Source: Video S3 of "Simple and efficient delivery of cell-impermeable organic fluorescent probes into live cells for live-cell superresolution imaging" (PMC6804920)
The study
Many bright, photostable organic dyes cannot cross the cell membrane by themselves. The authors test peptide vehicles, including one they designed called PV-1, by simply incubating them together with such dye probes and live cultured cells, and then image the cells by confocal or structured illumination microscopy (SIM, a superresolution method).

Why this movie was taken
It is part of the live-cell SIM imaging of single organelles. Live U-2 OS cells (human osteosarcoma line) express SNAP-Sec61β, a tag on the endoplasmic reticulum (ER). They were incubated for 1 h with PV-1 (4 µM) and SNAP-Alexa 488 (5 µM), a dye that binds the SNAP tag. Green is this dye, meant to report the ER. One panel, one colour. The printed clock runs from 00:00 to 06:00, read as minutes:seconds; 91 frames, so about 4 s apart if evenly spaced. The printed '7 frames/s' is probably playback speed. The scale bar has no printed length, and its value for this movie is not certain.

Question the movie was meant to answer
What does the labelled structure look like in a live cell, does its shape change over time, and what happens to the fluorescence signal during repeated imaging?

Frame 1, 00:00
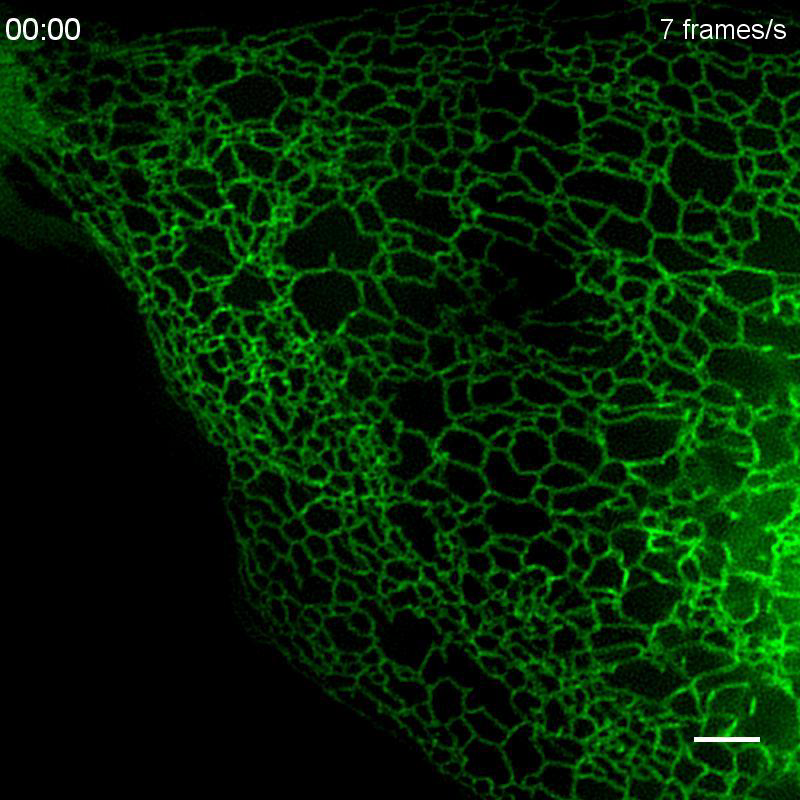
The peripheral endoplasmic reticulum (ER) of this cell is an intact, continuous tubular network, with thin tubules meeting mostly at three-way junctions and enclosing polygons of unlabelled cytoplasm. Sec61β is a small tail-anchored ER membrane protein, so the SNAP dye should trace the membrane itself. From other work, reticulons and REEPs curve these tubules, atlastins fuse them into junctions, and microtubule motors pull out new ones, so the mesh normally remodels within seconds. It provides a connected surface for lipid and protein synthesis, calcium storage and contacts with other organelles.

The dye cannot cross the plasma membrane alone. Its clean network pattern, with little signal inside the meshes of the thin periphery, suggests that PV-1 delivered it to the cytosol, where it bound its tag, although no control without peptide is shown here. Polygons are large in some regions and tightly packed in others, notably along part of the cell margin. Toward the cell interior the ER is brighter over a diffuse haze, probably because the cell is thicker there and adds out-of-focus membrane. Several tubules seem to end freely beside a sparse gap; these could be growing or retracting tips, or tubules leaving focus. The coming frames test whether the network remodels and how long its signal lasts.

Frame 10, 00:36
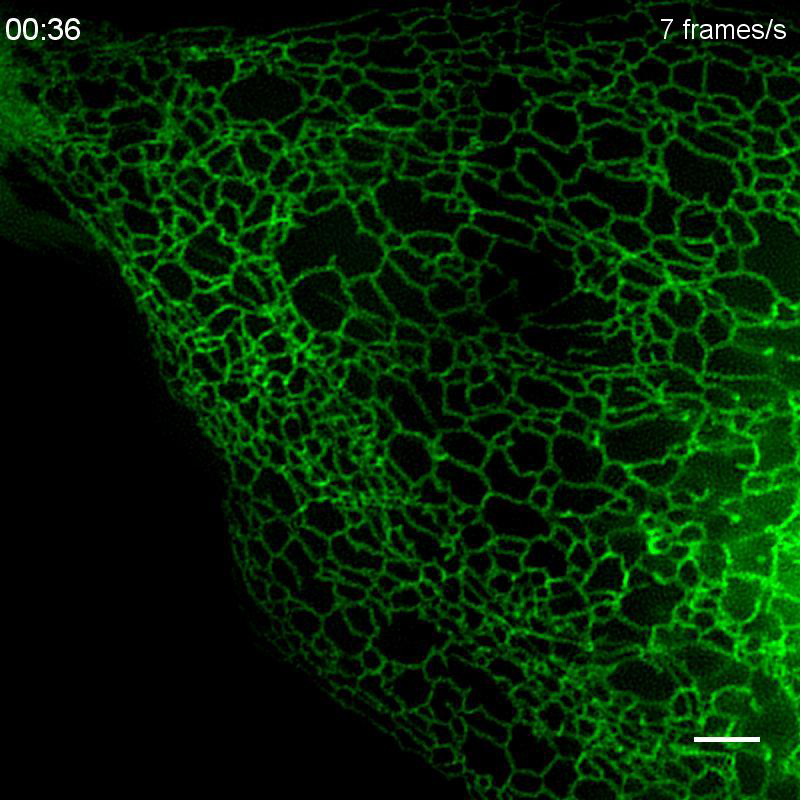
The ER is remodelling its tubules within seconds while keeping the network continuous. Near the brighter cell interior, a pair of long, nearly parallel tubules gives way by about 24 s to shorter branches, some with free ends. Farther out, a tubule beside a large mesh bends and joins its neighbours, and a small new polygon is outlined there by 36 s. This pattern fits tubule extension, junction sliding and fusion, probably driven by microtubule motors and atlastin, though neither is labelled here. Some apparent breaks could be tubules leaving the focal plane.

Several larger polygons persist with altered outlines, so turnover is local. The cell margin barely moves, which argues that cell movement is not causing these changes. The sparse gap also remains, and some tubules still point into it with apparent free ends; these are not all brief growth tips, and an unlabelled obstacle or a height difference could explain them. Tubule signal shows no obvious loss, so bleaching is slight so far.

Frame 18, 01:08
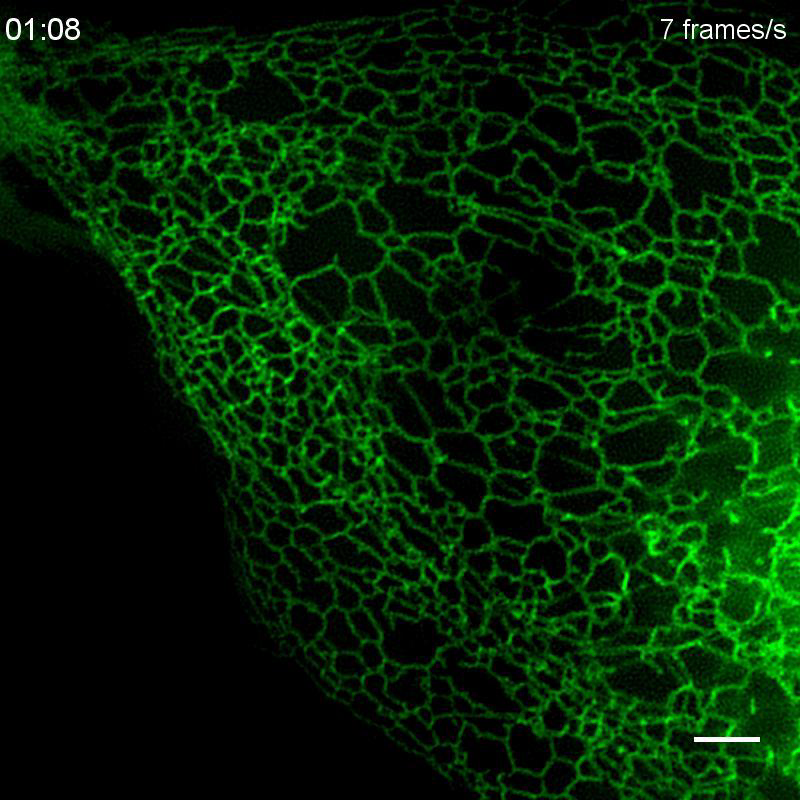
The ER keeps exchanging small meshes for larger ones and back again without breaking its overall continuity. Beside the cell interior, short tubules and free ends give way by about 00:48 to a wider, rounder mesh, which fits junctions sliding and merging or side branches retracting. Above the sparse gap, long tubules draw into a closely spaced, nearly parallel set that persists from about 00:52; they probably lie along a microtubule bundle, though microtubules are unlabelled.

Tubules also change shape without losing connections. Farther toward the margin, two large meshes become more angular as their curved edges straighten, suggesting tubules under tension pulling between junctions. A short stub on one of them survives the whole interval, and a hooked tubule near the gap keeps a free end from about 00:52, so not every end fuses quickly.

The gap and cell margin stay in place. Tubule signal remains similar, so bleaching still looks slight.

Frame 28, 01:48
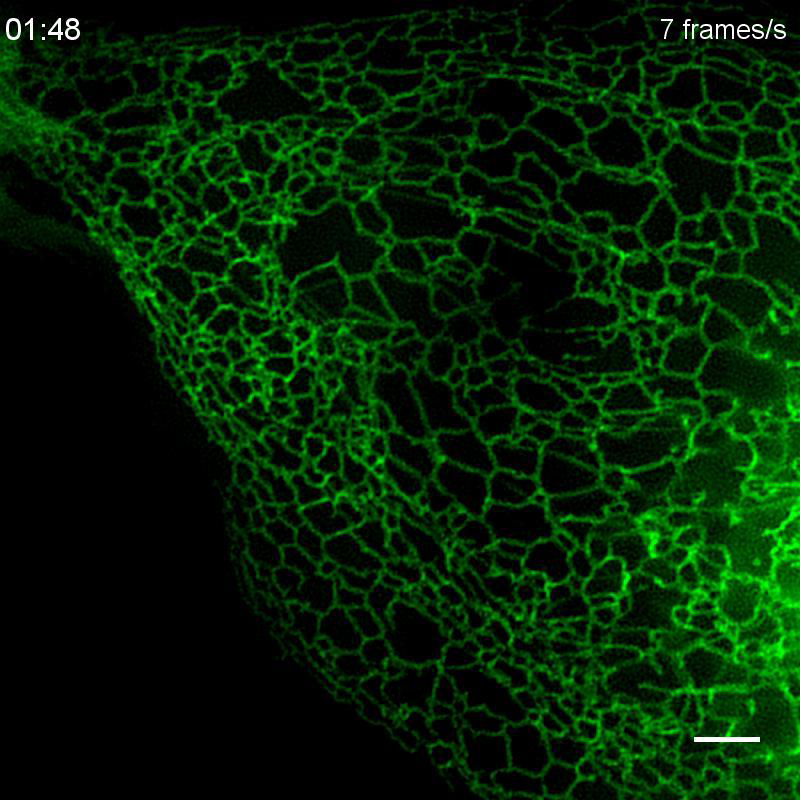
The ER is now drawing parts of its mesh into long, aligned tubules, while the surrounding network stays connected. In the crowded peripheral ER between the cell margin and the bright interior, short, tangled meshes partly give way by 01:48 to several nearly parallel tubules. A long, gently curved tubule also becomes distinct near the opposite margin by about 01:40. Such alignment probably reflects extension or sliding along microtubules, although tubules moving into focus could contribute.

Beside the interior, an earlier run of straight tubules loses its clear outline within seconds, and another straight tubule becomes prominent nearby from about 01:28, consistent with rapid local exchange. Yet a large mesh crossed by a slanting tubule keeps its layout, as does the small ring attached to it, so some junctions outlast their neighbours.

The aligned set above the sparse gap loosens but remains, and the stub on a large mesh still has not fused. The hooked tubule is no longer recognisable. Tubule signal shows no clear loss.

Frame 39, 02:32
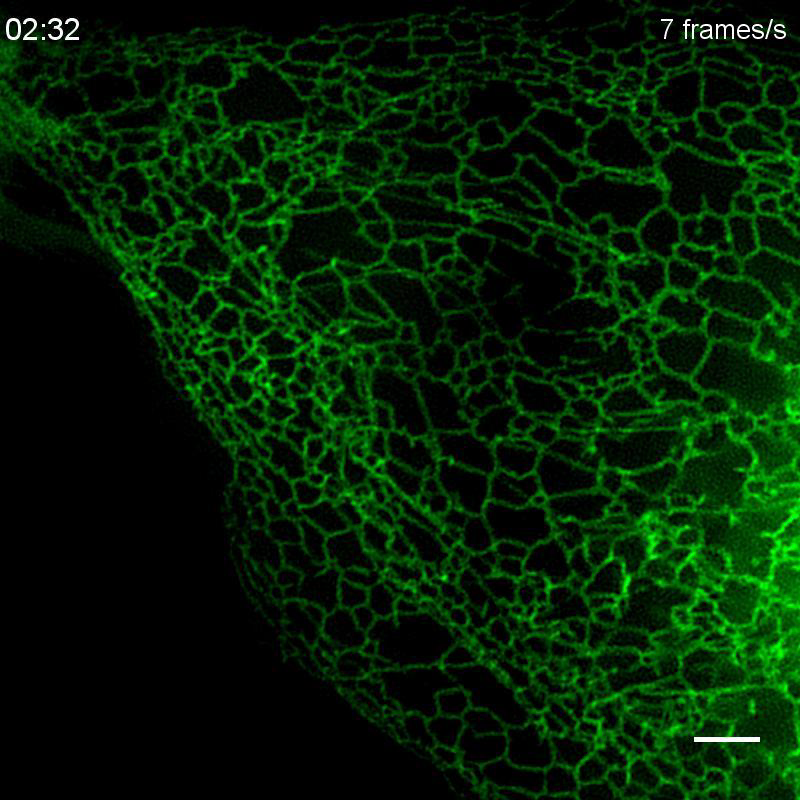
The ER is now straightening tubules beside the cell interior while enlarging meshes toward the lower margin. Along the top of a broad mesh close to the thick interior, loosely curved tubules draw into several straight, nearly parallel strands by about 02:16 and stay so to 02:32. This second aligned set, separate from the one above the sparse gap, probably forms by extension or sliding along microtubules, which are unlabelled.

Toward the lower cell margin, a rounded mesh widens and cross-tubules beneath it disappear, leaving broader spaces beside a long diagonal run of aligned tubules. Retraction or junction sliding probably removes such partitions, although loss of focus is possible for single tubules.

A stub projecting into a large mesh on the interior side of the sparse gap is still unfused at 02:32, so a free end can last for a minute or more. A tubule along another mesh looks comb-like at 02:04 but continuous soon after, so it probably moved during SIM acquisition rather than broke.

The aligned set above the gap remains, as does the gap. The network signal has begun a small, steady decline, to about 9% below its starting level, which fits early bleaching.

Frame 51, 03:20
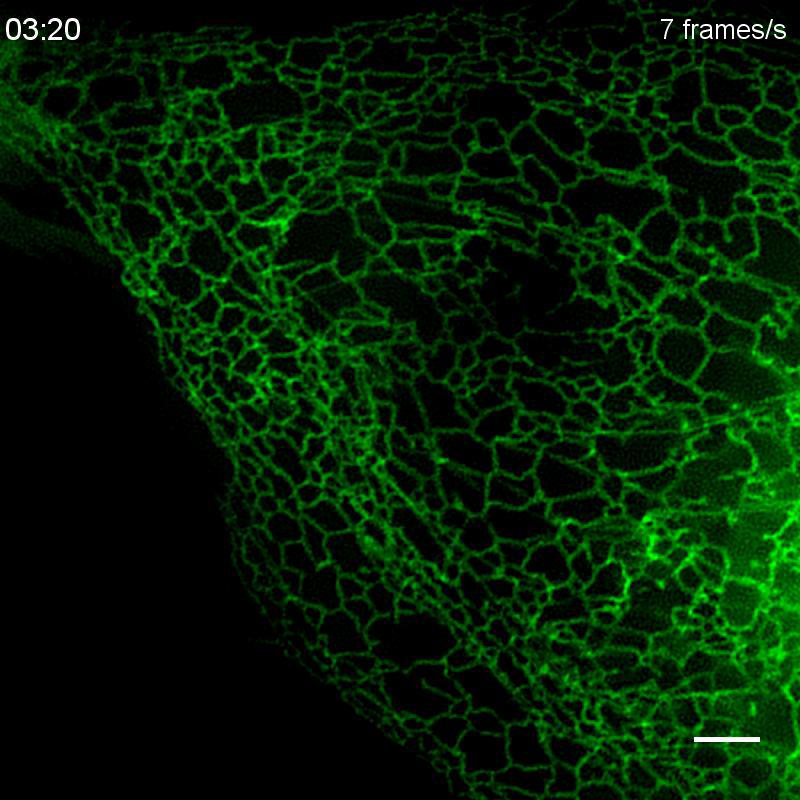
The ER is now extending the aligned tubules beside the cell interior, while other tubules there come and go. From the set along the top of the broad mesh, a straight, thin tubule reaches inward from about 02:56 and still runs into the bright region at 03:20. Such straightness over a long distance suggests extension along a microtubule, although a tubule rising into focus could look the same. Just below, a slanting tubule crosses a hazy mesh by about 02:56 but spans it only briefly: by 03:16 just a short piece remains, which fits failed anchoring and retraction or a loss of focus. The rounded mesh next to the interior keeps its shape.

Near the lower cell margin, a small polygon loses one side by 02:44; its remains reconnect for a time, then leave a tubule with a free end at 03:20. In the crowded periphery, membrane gathers into a brighter patch beside a large mesh from about 02:48 and remains, fitting bunched tubules or a tiny sheet; SIM cannot clearly separate these here.

Rearrangement is also slowing. Over 32 seconds, about 13% of tubule length now lies in new places, against about 17% in the first minute. The signal is about 12% below its start.

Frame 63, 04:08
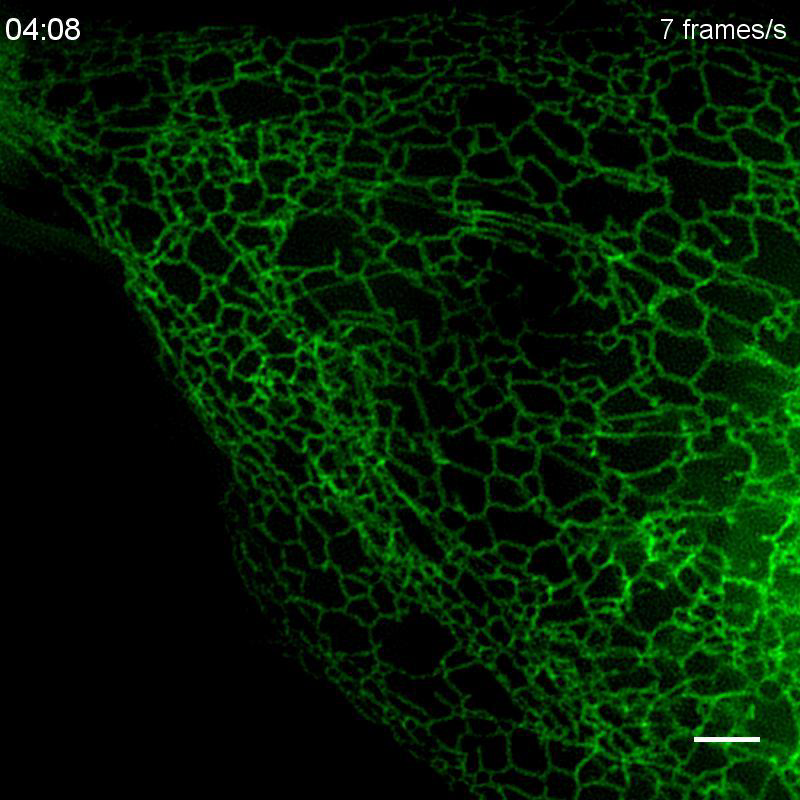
The ER gives up its new reach toward the cell interior but keeps aligned tubules elsewhere. The straight tubule that ran into the bright region loses its inward stretch by about 03:44, leaving a straight, nearly horizontal tubule along the top of a broad mesh that persists to 04:08. It may have retracted, slid sideways or left the focal plane. Just above, a bright, streaky patch of membrane projects from the interior beside the rounded mesh from about 03:36 and stays, probably bunched tubules or a small sheet, with some out-of-focus membrane.

Tubules above the sparse gap draw into smoother parallel arcs that fan out from one bright knot at their outer end, and those along the crowded cell margin also become more aligned, as expected if they follow microtubules. A tubule crosses a polygon near the inner end of the arcs by 03:32 and still divides it at 04:08, so this partition is lasting. The earlier bright patch in the crowded periphery is now less distinct, which favours transient bunching over a stable sheet.

The rounded mesh and sparse gap persist. The network signal is now about 15% below its start and still falling smoothly, as expected for gradual bleaching, yet fine tubules remain easy to follow.

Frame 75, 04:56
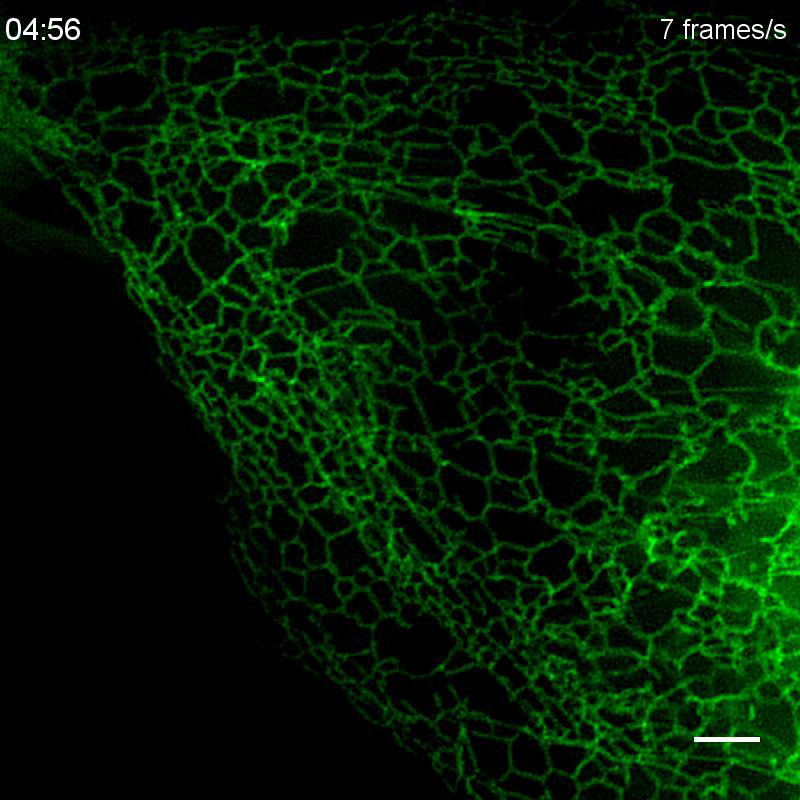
The ER is turning a knot of membrane beside the cell interior into one broad loop. The tight cluster of tiny rings there is still recognisable at 04:36, opens by about 04:44 and is a wide hook by 04:56. Loss of the junctions between neighbouring rings would merge them this way. Just below, the bright patch loses its streaky outward spur and draws back toward the interior, consistent with bunched tubules sliding inward. Across the hazy mesh beneath it, a short straight tubule pokes out from the interior at 04:16 to 04:24 and disappears; at 04:52 a thin, straight one spans the mesh and remains at 04:56. This may be a failed and then a successful extension along one track, but its sudden full length could also be a tubule entering focus.

Farther down, a bright cluster of small rings persists while smaller polygons beside it change outline. The parallel bundle above the sparse gap loosens at its inner end, while its bright outer knot stays.

The gap holds its place, and the cell margin shifts only slightly. Rearrangement keeps slowing: about 10% of tubule length now changes place in 32 seconds. The signal is about 20% below its start, although fine tubules remain readable.

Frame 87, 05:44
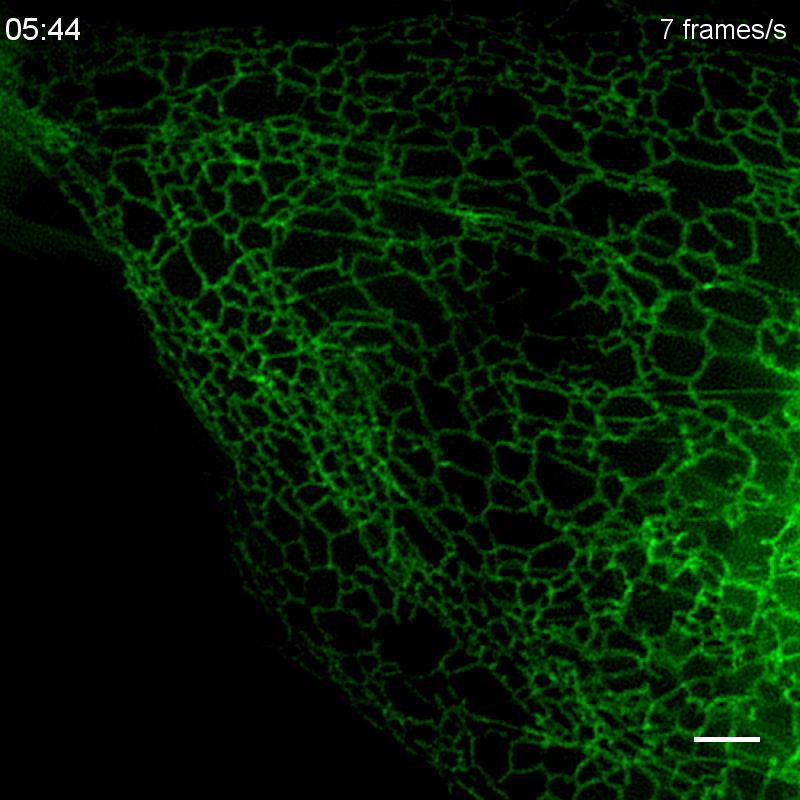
The ER again stretches membrane into long, aligned tubules. Above the sparse gap, the parallel bundle regains a clear inner stretch, and by 05:44 a nearly straight run of tubules reaches farther toward the interior. Alignment returning along roughly the same path suggests reuse of a lasting microtubule track, though this remains a guess. The thin, straight tubule below the broad loop stays throughout, so it was not merely a momentary focus change.

Beside the outer end of the bundle, a tubule crosses a formerly open, rounded mesh by about 05:32 and stays, dividing it. Nearer the interior, an arched tubule appears beneath a straight, slanting one by about 05:00, fades around 05:28 to 05:40 and is partly visible again at 05:44, while the slanting tubule stays. The arch is therefore a second tubule, probably moving in and out of focus, rather than the first one going slack. Toward the lower margin, a large mesh loses its lower border at about 05:16 to 05:24, but a faint border is back by 05:32, which also favours focus over lasting retraction.

The bright cluster of small rings, the broad loop and the gap persist. The signal is about 23% below its start, but fine tubules remain resolvable.

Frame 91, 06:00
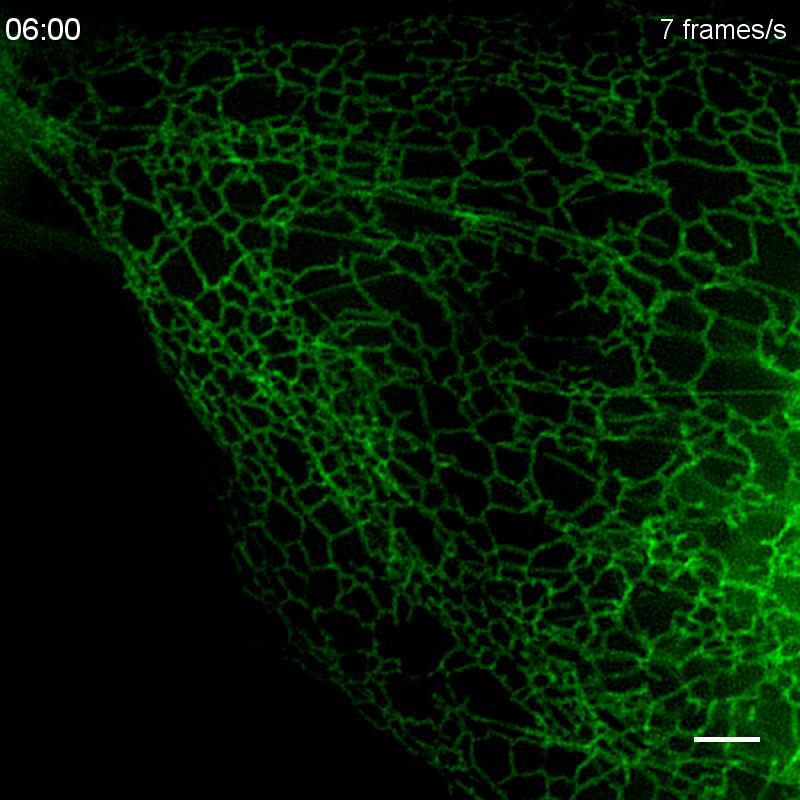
The ER is still remodelling in these last 16 seconds, mostly by small shifts around lasting junctions. The thin, straight tubule below the broad loop now lines up with segments farther out, forming a longer, nearly straight run by 06:00. This fits outward extension or recruitment of neighbouring membrane along the same presumed microtubule. Just beneath, a rounded mesh flattens against the straight tubule along its lower side, probably through junction sliding.

Other parts hold. The arched tubule near the interior is clear again beneath the slanting one, and the cluster of small rings, the aligned bundle and the sparse gap remain. In a large mesh nearby, a slanting tubule keeps an apparent free end.

Over six minutes, the ER has exchanged tubules within seconds while its overall tubule density changed little, but the exchange has slowed. About 17% of tubule length moved to new places in 32 seconds at the start, and only about 10% does so now. Other work sets ER density by the balance of junction sliding and new tubule growth (PMC11494354), so both have probably slowed together. Light damage, cooling or energy shortage could do this; the movie cannot tell which. The network signal ends about 25% below its start, still enough to resolve fine tubules.

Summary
The ER of this cell is one connected membrane network whose tubules and polygons are continually rebuilt, but more slowly as the movie goes on. From other work, curvature proteins shape the tubules, atlastins fuse them and microtubule motors pull them; none is labelled here. At 00:00 thin tubules meet mostly at three-way junctions, with crowded meshes near one margin and brighter, hazier ER toward the interior. By 00:36 paired tubules had given way to shorter branches and a small polygon had formed. Parallel tubules gathered above a sparse gap by about 00:52, and a second straight set formed beside the interior by about 02:16. From it a tubule reached inward by 02:56 and lost that reach by about 03:44. A knot of small rings opened into a broad loop between 04:36 and 04:56, and a straight tubule crossing a hazy mesh from 04:52 joined a longer run by 06:00. Toward the lower margin, meshes widened. The gap and overall continuity lasted, and the margin shifted only slightly, so remodelling was local, probably by tubule extension, retraction, junction sliding and fusion. The share of tubule length found in new places after 32 seconds fell from about 17% to about 10%, while total tubule length changed by only a few percent.

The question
The movie answers this partly. The labelled structure is a tubular, polygonal network, as expected for ER, clear from 00:00 onward. Its shape clearly changes: 00:00, 01:08, 03:20, 04:56 and 06:00 show different local meshes within a stable overall layout. The signal holds for about the first minute, then falls steadily, by about 9% at 02:32, 15% at 04:08 and 25% at 06:00. The smooth fall fits bleaching, and fine tubules remain resolvable, but slow focus drift may contribute and display values may not be linear. The movie has no peptide-free control, second ER marker or comparison dye, so it cannot prove PV-1's role or superior photostability.

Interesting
1. ER rearrangement slows by roughly 40% over six minutes, in all parts of the field, while tubule density hardly changes. In a model tested against live cells, density depends on the balance of junction sliding and new tubule growth (PMC11494354), so both may slow together. I am confident of the slowing, but not of its cause: light damage, cooling and energy shortage are all possible. Imaging sister cells at lower light dose or longer intervals, at fixed temperature, would test it.

2. The bundle above the gap changes length and loosens, yet keeps nearly the same path and a bright knot at its outer end from 00:00 to 06:00. The ER may reuse a stable microtubule track anchored at a lasting junction. I am fairly sure of the fixed knot; the track is a guess. Imaging tubulin and acetylated tubulin with ER, then adding low-dose nocodazole, would test it.

3. The sparse gap persists for six minutes, and tubules end beside it. An organelle or a height difference may exclude ER from this focal plane. I am confident that it persists, but not why. Another movie of this study shows ER tubule tips beside moving labelled spots, so organelles could also hold or pull some free ends. Z-stacks with lysosomal, mitochondrial and plasma-membrane markers would test this.

